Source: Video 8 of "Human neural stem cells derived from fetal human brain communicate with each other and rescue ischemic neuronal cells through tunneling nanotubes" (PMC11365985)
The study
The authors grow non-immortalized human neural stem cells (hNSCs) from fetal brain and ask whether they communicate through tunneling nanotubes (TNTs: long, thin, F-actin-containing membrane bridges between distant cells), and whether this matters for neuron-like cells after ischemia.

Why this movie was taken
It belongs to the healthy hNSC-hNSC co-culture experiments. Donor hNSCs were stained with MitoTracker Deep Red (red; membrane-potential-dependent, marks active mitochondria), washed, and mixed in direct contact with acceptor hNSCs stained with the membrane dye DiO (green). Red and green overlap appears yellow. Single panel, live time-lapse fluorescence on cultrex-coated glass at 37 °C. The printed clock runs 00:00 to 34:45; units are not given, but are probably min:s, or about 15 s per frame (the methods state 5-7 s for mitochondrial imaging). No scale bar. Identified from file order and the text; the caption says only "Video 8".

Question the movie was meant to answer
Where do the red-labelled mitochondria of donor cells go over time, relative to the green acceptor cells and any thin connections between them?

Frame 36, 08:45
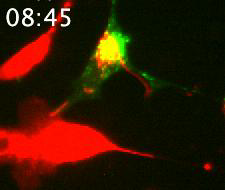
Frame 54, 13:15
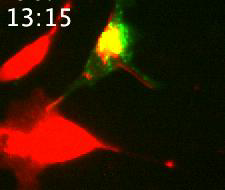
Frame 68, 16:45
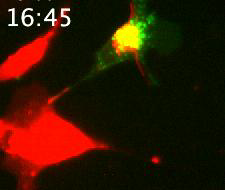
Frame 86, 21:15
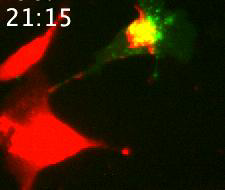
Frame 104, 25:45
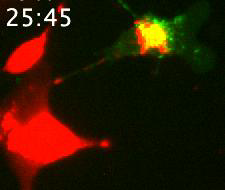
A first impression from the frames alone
A small MitoTracker-positive body appears to be left behind where the acceptor's branch retracted, and stays there to the end. Seen: between about 04:45 and 09:45 a MitoTracker-positive body sits far out on the branch. After the branch releases at about 10:00, a faint MitoTracker-positive point remains at almost the same place and hardly moves for roughly 25 min, with no DiO-positive process visibly linking it to the cell. The notes describe only the body running back, so the parked body may have divided, or there were two bodies. Established: migrating cells can leave organelle-containing membrane bodies (migrasomes) on retraction fibres, and some cells shed mitochondria this way (mitocytosis). Inference: the acceptor may shed part of a mitochondrion during abrupt retraction. This would contrast with the lower donor, which reels its bead in. It would also be a route for mitochondria between cells that needs no bridge.

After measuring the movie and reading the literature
The "left-behind" red speck was already there
A faint red speck that seemed to be shed when a neural stem cell's side branch let go was already at that spot in the first frame, and the brighter red body that had parked beside it stayed separate and left with the branch.

What cannot be tested comes first: no membrane or migrasome marker was used, the recording starts after the speck was in place, and there is one release event in one cell. What the speck is, and how it got there, is therefore open. Whether it came from this release can be answered.

The proposal was that an acceptor human neural stem cell, on abruptly withdrawing a side branch, left part of a mitochondrion on the glass. A red point does last after release: it exceeds every empty-glass aperture in 101 of 101 frames from 40 to 140. But it also does so in 19 of 19 frames before the red body parks there, and in 20 of 20 frames around its stay. It was easy to miss because the DiO-positive branch then lay over or beside it.

While the body is parked, the two are resolved as separate peaks in 16 of 20 frames, 6-9 pixels apart; in three frames the automatic search returned only the brighter body, and in frame 20 only the speck. At release the body's signal leaves its place (1685 to 121) and the outermost red point of the branch moves inward. The speck does not gain: 16.8 before parking, 15.0 just before release, 14.3 just after. A fragment fainter than that scatter would escape notice. The kymograph shows one unbroken line. The first reader's own refuting condition is met.

The branch did not carry the speck. Its ridge slides about 8 pixels across that column before release, while the speck moves about 1. The speck's total drift, -0.9 and +1.2 pixels, has the direction of a steady fixed phase object (-0.2 and +1.9), though the sizes differ and a second object, partly covered early on, gave a mixed result. That it is stuck to the dish is thus likely, not proven.

A second fixed red speck can be seen beyond a donor tip before the donor's bead passes. Both specks lie where processes had been, so deposits older than the recording remain possible; stray dye or debris is equally possible. Supplementary Fig. 2B shows isolated MitoTracker dots outside labelled cells in a related co-culture, and mitochondrial dyes can move without mitochondria.

The paper shows this field in Fig. 5A but marks only the lower-left bridge. Expulsion of mitochondria in migrasomes is known in HUVECs and, by a review, in macrophages and neutrophils; nothing new is left here. The contrast with the donor's reeled-in bead falls away, because the parked body went back with its branch. The finding should be dropped.

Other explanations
1. Parked body divides at release and leaves a fragment (first reader), about 2%. For: 6-9 px away, abrupt departure. Against: speck there in 19 of 19 earlier frames; no gain.
2. Older deposit left before frame 1 by this branch or by the right-hand cell: a possible origin inside the best explanation, roughly one in three, a judgement only. For: at frame 1 a phase-dark process joined to the right-hand cell lies over or just above it and then withdraws; both fixed specks (2 of 2) lie on the track of a retracting process. Against: no deposition recorded, no membrane or fibre resolved, no marker.
3. Mitochondrion held in an unseen thin fibre that stayed attached, about 5%. Against: the visible branch slid off it before release. Fibres below resolution cannot be excluded.
4. Sensor, overlay or codec artefact, about 3%. Against: 20 px wide and drifting in the same direction as fixed phase objects.

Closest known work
Nearest opened: PMC12226421, HUVEC migrasomes containing MitoTracker-positive mitochondria, with WGA, TSPAN4 and electron microscopy. Same: the route the first reader proposed. Differs: no release event or marker here. Nothing is left as new.
PMC11349668 (review, opened): cites Jiao et al. 2021, mitocytosis in macrophages and neutrophils under mild mitochondrial stress.
PMC10917768 (opened): mitochondrial dyes transfer without mitochondria, so a red speck need not be a mitochondrion.
PMC11365985 (source, opened): same field, speck not mentioned.
PMC13030966 (search abstract only): MitoTracker passes from astrocytes to neurons independently of mitochondria.
PMC9950420 (search abstract only): migrasomes form by swelling of retraction fibres.

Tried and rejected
Repeated frames: no near-identical consecutive pair. Hot pixel: rejected by size and drift. Division: rejected by presence before parking and by flux. Attachment to the branch: compared positions. Drift: registration of the lower-right region gave senseless shifts and was discarded. Debris centroids were mixed: (197,145) gave -0.7 in x and -0.6 in y overall, opposite in y to the spot, but a donor process covers it in the early window, and from frames 41-52 on it moves +0.9 in y; (216,27) jumped in the last window; (158,172) was steady in direction. Phase at the speck reads +4.0 against -8 to -11 for dark debris, so phase identifies no vesicle or dark particle; overlay or codec bleed may cause the positive value. Static-spot search in the main movie mostly returned moving objects averaged over time; faint (104,174) and (109,166) near the donor were not followed up. Untestable here: membrane, migrasome marker, genetic mitochondrial tag, anything before frame 1.

